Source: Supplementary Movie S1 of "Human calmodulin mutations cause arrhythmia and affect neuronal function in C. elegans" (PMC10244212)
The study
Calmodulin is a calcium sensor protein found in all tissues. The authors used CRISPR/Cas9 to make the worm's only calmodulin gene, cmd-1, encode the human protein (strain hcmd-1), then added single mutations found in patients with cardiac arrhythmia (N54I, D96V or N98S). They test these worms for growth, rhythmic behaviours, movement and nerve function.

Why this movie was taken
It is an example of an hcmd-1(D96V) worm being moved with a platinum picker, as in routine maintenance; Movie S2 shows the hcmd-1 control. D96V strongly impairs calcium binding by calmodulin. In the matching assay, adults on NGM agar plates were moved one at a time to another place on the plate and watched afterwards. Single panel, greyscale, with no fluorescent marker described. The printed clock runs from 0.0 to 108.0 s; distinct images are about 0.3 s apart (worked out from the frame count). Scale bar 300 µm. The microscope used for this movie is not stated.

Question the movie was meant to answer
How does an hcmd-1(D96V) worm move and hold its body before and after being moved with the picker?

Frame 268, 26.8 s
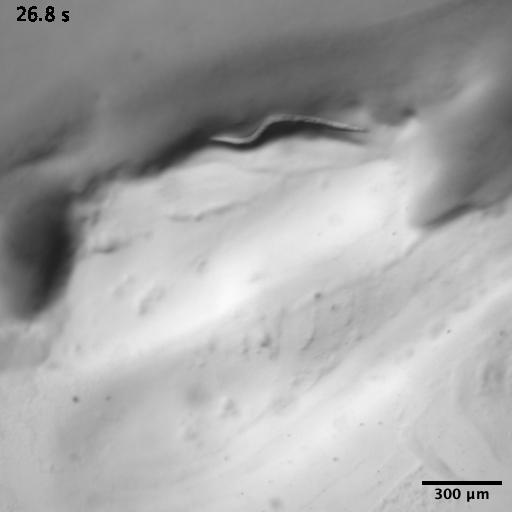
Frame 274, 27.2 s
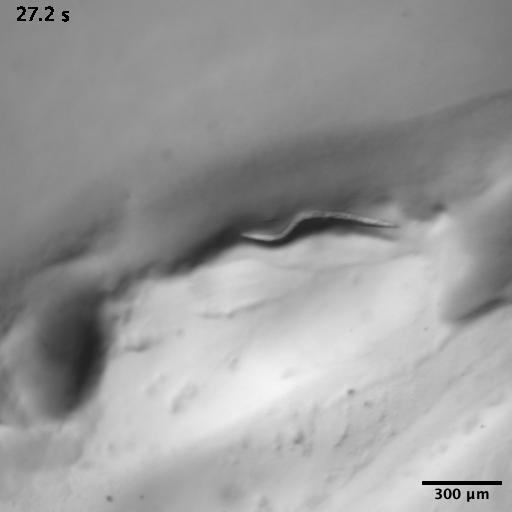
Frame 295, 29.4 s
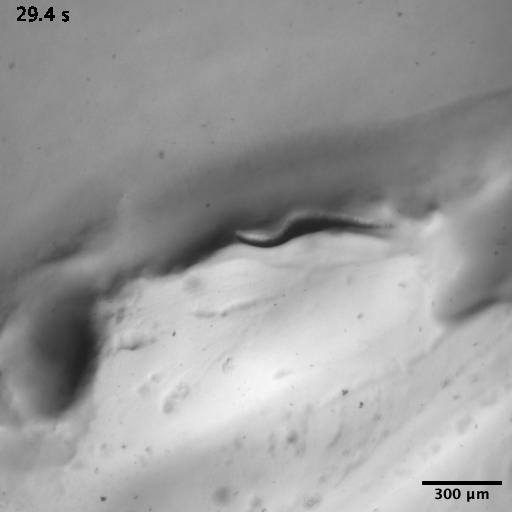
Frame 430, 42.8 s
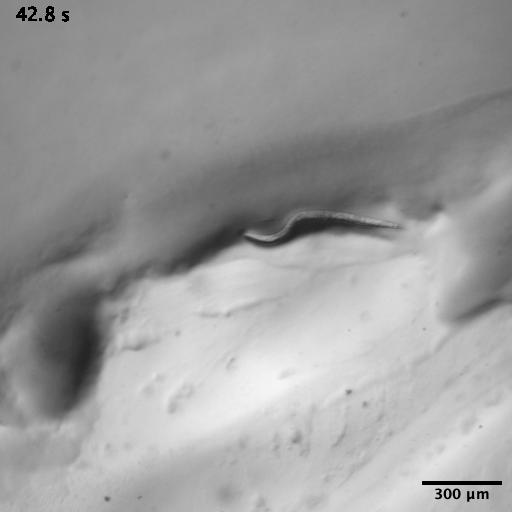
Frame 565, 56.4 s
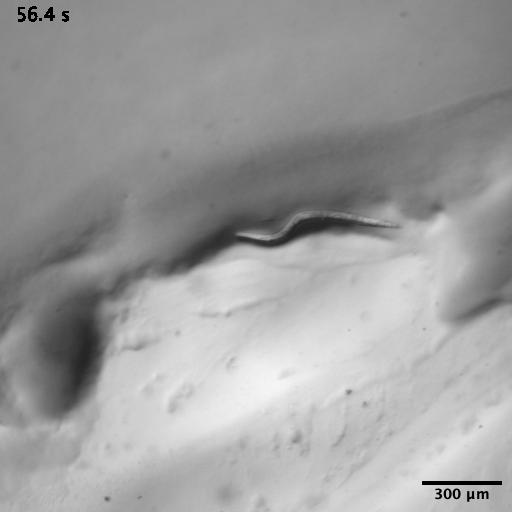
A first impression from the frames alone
Handling switches a normally crawling D96V worm into about a minute of reversible locomotor failure. Seen: before the pick the worm crawls at about 0.12 mm/s with smooth alternating bends. From 22.4 s it makes little net progress for nearly a minute, a travelling wave is clear by about 88 s, and speed is near 0.1 mm/s by 108 s. Known: gentle-touch currents usually adapt within about a second, and the hcmd-1 control in Movie S2 leaves its own lump within about a second. Inference: D96V calmodulin may be adequate at resting activity but fail to end the excitation that follows a strong stimulus, much as a stress-triggered arrhythmia appears in an otherwise working heart. Weakened calcium feedback on channels such as EGL-19 is one candidate; the movie reports no calcium. It is one animal on uneven agar.

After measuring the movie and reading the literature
Moving a calmodulin-mutant worm halts crawling for a minute
In one worm with a calcium-blind calmodulin, being moved with a wire was followed by about a minute of small movements on the spot before it crawled away, which is the handling-induced cramp the authors filmed it to show.

The first reader saw a worm with D96V calmodulin crawl normally, get moved with a wire pick, stall for about a minute and crawl off. In the one D96V worm filmed, that is right. Untested are the cause and mechanism, and two tests for a violent cramp came out against it.

Before the pick the worm travels at 0.115 mm/s. The pick clears it by 22.4 s. From 31 to 75 s its head tip ends 24 µm and its tail 7 µm from where they began, while the agar stays within 1.2 µm. It twitches: 6 µm per 0.2 s at the head, 3 µm at the tail, against 0.24 µm for background. Yet this is less than the head's own fast motion during crawling, 4.5 against about 15-17 µm, by trackers that are only roughly comparable. The body looks shorter than before the pick, but traces no longer after recovery. So the movie shows lost propagation with small twitches; it does not by itself show cramped muscle. A reversal comes at 76-80 s, forward progress from about 85 s, and 0.086 mm/s at the end. The stall lasted about 62 s; its first three seconds were judged by eye.

The control in Movie S2 does not leave its lump within a second: the head emerges that fast, the tail about six seconds after release. Six against sixty-two seconds is a real contrast, but between one worm of each strain on different ground.

The reading as a handling convulsion rests mainly on the paper. The movie is captioned 'Muscle convulsions in hcmd-1(D96V)'. Convulsions brought on by the pick, growing with repeated moves, are in the text. Blinded scoring gives about 49% of 75 D96V worms and none of 75 in each other strain, p = 3.7e-14. Half of D96V worms therefore moved normally. D96V worms are otherwise fully motile, so the triggered, reversible character is already implied. Ridge trapping may have lengthened this episode.

That D96V calmodulin suffices at rest but cannot end strong excitation, perhaps through EGL-19, is compatible and untested. The authors raise calcium channels, CaMKII and GABA, and aldicarb and levamisole hypersensitivity fits several routes. Tens of seconds without waves after a strong stimulus is known: shocked wild-type worms take 33 s to recover, GABA-deficient ones 90 s.

What remains is one worm's duration and motion trace. The reversal before recovery is weak: only one of three backward shifts preceded it. Timing recovery on flat agar in many worms is the useful next step.

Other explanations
1. Trapping by ridge or water film: about 12% as main cause, more as a contributor. For: the worm lies in a shadowed groove that keeps its imprint; small head motion suits a held worm too. Against: 1 of 1 control cleared a lump in about 6 s, but it is a larger worm on different ground; the D96V worm left unaided with the ridge visibly unchanged; strain specificity at n = 75 per strain.
2. Quiescence, freezing or hesitation: about 6%. For: head motion below crawling level; D96V directionality is low. Against: continuous small twitching of both ends above background, and 0 of 75 in the other four strains under the same handling.
3. Mechanical injury: about 2%. Against: recovery to 0.086 mm/s.
4. Within the handling response, reduced GABA or UNC-43/CaMKII signalling rather than channel feedback. The authors name these and voltage-gated calcium channels and decide nothing. At least as likely as EGL-19.
5. Imaging artefact: below 1% (background 1.2 µm over 44 s, frames distinct).

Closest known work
PMC10244212 (source, opened) is nearest: same strain, movie, stimulus and effect. What is left as new is only a duration and motion trace for one worm.
PMC5036823 (passages opened): electric shock paralyses and convulses wild-type worms, which resume waves in 33.0 ± 4.5 s, versus 89.5 ± 10.5 s in GABA-deficient unc-25. Same: reversible loss of the wave for tens of seconds after a strong stimulus, longer in a mutant. Differs: electric stimulus in liquid, other gene.
PMC2787625 (passages opened): acr-2(gf) worms shrink on touch and convulse spontaneously through excitation/inhibition imbalance. Differs: also spontaneous, real shrinking, other gene.
PMC6200019 (search opening only): PTZ-induced head-bobbing convulsions in unc-49. Differs: drug-induced.
PMC5068957 (search opening only): bang-sensitive flies, seizure-like activity and paralysis after mechanical shock. Differs: fly.
PMC10065082 (search opening only): D96V calmodulin and NaV1.6 in heart cells. Differs: not worms or behaviour.

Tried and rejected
Band kymographs and first motion boxes missed the body and tail; replaced using a temporal-variance map. No convulsion rhythm. Shortening as a cramp sign: length did not return after recovery. Twitching as more vigorous than normal head motion: it came out smaller, 4.5 against 15-17 µm. 'Posterior nearly stationary' is withdrawn: tail range is 35 µm against 43 for the head. Mid-body template not used (shadow texture). Registration at 22.8-24.8 s failed, and the S2 head trace was not used because the tip detector jumps. Skeleton lengths (200-212 px) exceed hand traces (191-194 px), so hand traces were compared throughout.

